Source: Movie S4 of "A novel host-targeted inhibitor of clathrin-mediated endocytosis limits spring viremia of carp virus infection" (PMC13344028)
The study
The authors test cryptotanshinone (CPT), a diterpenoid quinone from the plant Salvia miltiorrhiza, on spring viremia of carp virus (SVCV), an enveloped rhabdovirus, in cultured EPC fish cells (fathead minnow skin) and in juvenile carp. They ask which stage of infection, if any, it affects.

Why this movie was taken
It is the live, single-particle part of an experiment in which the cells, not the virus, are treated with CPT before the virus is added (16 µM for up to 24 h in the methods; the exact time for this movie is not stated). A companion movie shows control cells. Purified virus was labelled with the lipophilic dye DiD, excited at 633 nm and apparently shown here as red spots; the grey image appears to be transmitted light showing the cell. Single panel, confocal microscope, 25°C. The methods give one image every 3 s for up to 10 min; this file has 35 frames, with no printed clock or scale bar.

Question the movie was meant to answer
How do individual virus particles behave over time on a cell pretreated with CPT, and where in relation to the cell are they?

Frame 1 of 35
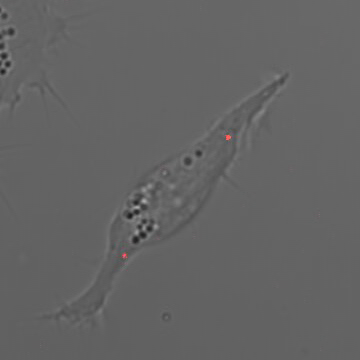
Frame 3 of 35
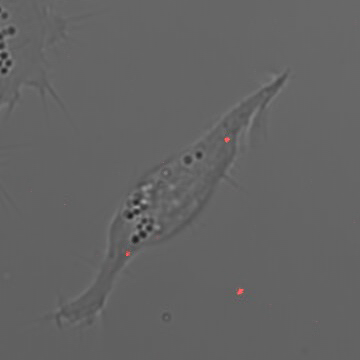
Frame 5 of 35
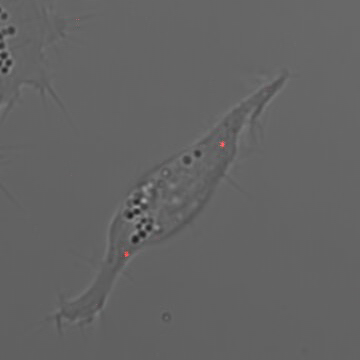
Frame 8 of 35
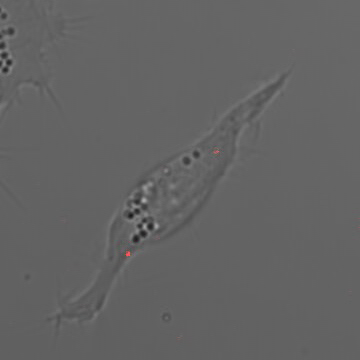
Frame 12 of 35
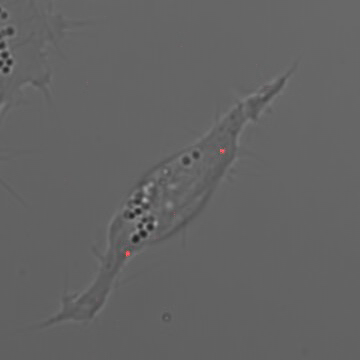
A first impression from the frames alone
One virus particle moves in, out and in again, then passes the droplets as it fades. Frames show inward movement to about frame 9, partial return outward to frame 12, renewed inward movement, then two long steps at about frames 19-21 past the smaller droplet, ending as a faint trace. Dimming is partly reversible (bright again at frame 12), and the spot looks broader and sparser when dim, which suits defocus. From established knowledge, endosomes under opposing dynein and kinesin pull reverse like this. By inference, motor transport is plausible in a CPT-pretreated cell, so the drug would not have abolished it, but surface wandering is not excluded. The companion control particle is reported to behave similarly.

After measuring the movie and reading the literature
One of two bound virus particles still moves
In the one film of a drug-pretreated fish cell, titled as showing virus immobilized at the surface, one of the two lasting virus spots stays put while the other travels toward the cell body, and the paper's figure traces only the one that stays; whether the moving one is inside the cell is not shown.

Tests that would decide entry or motor transport (membrane label, z-stack, surface strip, cytoskeletal drugs) are not in this movie. What follows is one cell with two lasting spots.

One of the two sits at the cell edge for all 35 frames: net 3 px, steps 0.74 px, brightness steady or rising. The other starts near the base of the process and travels 22.9 px toward the body by frame 19, with a 5.6-5.9 px return between frames 9 and 12. Debris, droplets and nearby texture barely move, so neither drift nor reshaping carries it. That part of the first reader's account is confirmed. From frame 20 the signal is near codec noise; a trace at (200,163) lasts four frames and makes passage of the smaller droplet likely, but the two long steps should not be measured.

The fade is best read as leaving focus: it reverses at frame 12, the neighbour does not bleach, and the dim spot is broader than a digitally dimmed neighbour. The S3 control particle fades and broadens likewise; the two S1 particles do not.

Several measurements oppose the motor reading. A return this large arises in 12-18% of drift-plus-diffusion walks. Directedness is modest (axis-free p=0.022, uncorrected), and only one of three control tracks passes the same test. Distance from the side outline does not grow, so 'inward' means along the long axis. Surface wandering is therefore as likely as internal transport: dengue particles do it before capture, and surface motion was also measured on chlorpromazine-treated cells. I give 0.45 to internal by frame 19 and 0.25 to opposing motors.

What stands is narrower. The movie's title says pretreatment immobilizes virus; the text says 'a fraction' stayed immobilized. Fig 4F shows this cell with both spots, yet the box, stills and trail cover only the stationary one. The mobile one is neither traced nor mentioned in the passages read. This does not contradict the paper: about 40% of internalized RNA remains after 24 h in Fig 4B and transferrin uptake in Fig 5 is reduced, not abolished. A partial block would allow such particles. But the printed trail is a selected example, one of two. The closest opened precedent is dengue under chlorpromazine (PMC2592694); only this instance in SVCV is new. Many tracks with a membrane label in both conditions are needed to say whether CPT changes the moving fraction.

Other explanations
1. Movement on the outer surface (diffusion with drift, or membrane/actin flow), 0.45. FOR: dengue particles diffuse on the surface before capture, and surface diffusion constants were measured on chlorpromazine-treated cells; reversal fits drift plus diffusion; distance to side outline unchanged; a sloping surface also defocuses. AGAINST: axis-free p=0.022 and MSD exponent >1, one track; nearby texture does not flow along, though it may report the interior.
2. Passive carriage by the reshaping process, <0.05: droplets and texture move little and return.
3. Bleaching or dye loss as sole cause of fading, <0.1: stable neighbour, recovery at f12. Dye loss as a contributor is not excluded.
4. Codec noise explains the frames 20-24 steps, 0.35.
5. Uptake before recording, or a non-clathrin route: untested.
6. Aggregate or dye particle rather than one virion: untested; no virus co-label.

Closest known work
Nearest opened: PMC2592694 (opened passages): DiD-labelled dengue virus tracked singly; surface diffusion before clathrin capture, and surface motion also measured with clathrin uptake blocked by chlorpromazine. Same: dye, method, a particle moving despite an entry blocker. Differs: virus, cell, drug; it has clathrin and Rab markers. Left as new: only that 1 of 2 SVCV spots in one CPT-pretreated EPC cell moves.
PMC13344028 (opened, source): same movie; reports the immobile fraction, does not trace the mobile spot.
PMC6256031 (opened passages): aquareovirus in fish cells, slow actin-dependent then faster microtubule-dependent inward motion; no track under an entry blocker in the passages read.
PMC7872075 (opened passages): PEDV moving both ways on microtubules, with motor labels; this movie has none.
PMC4963122, PMC3280520 (not opened; search results): rhabdovirus endocytic entry.

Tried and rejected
Stage drift and texture flow. Bleaching. Compression as sole cause of broadening: simulated JPEG, plus S1 spots under their real codec; S4's own dim spots are broader (3.4 vs 2.95 px) but many are the tracked spot itself, so not independent. Reversal as proof of motors (12-18% under drift plus diffusion). My first report's claim that directed motion repeats in all control tracks: narrowed, 1 of 3 passes the axis-free test. Removing the largest step leaves 17.3 px net, so one jump does not make the result. Distance-to-outline test came out against deepening. Velocity in micrometres: no scale bar. Frame interval: Fig 4F stamps fit frames 1, 6, 11, 16, 21 at about 2.9 s (inference). First texture method failed and was replaced.

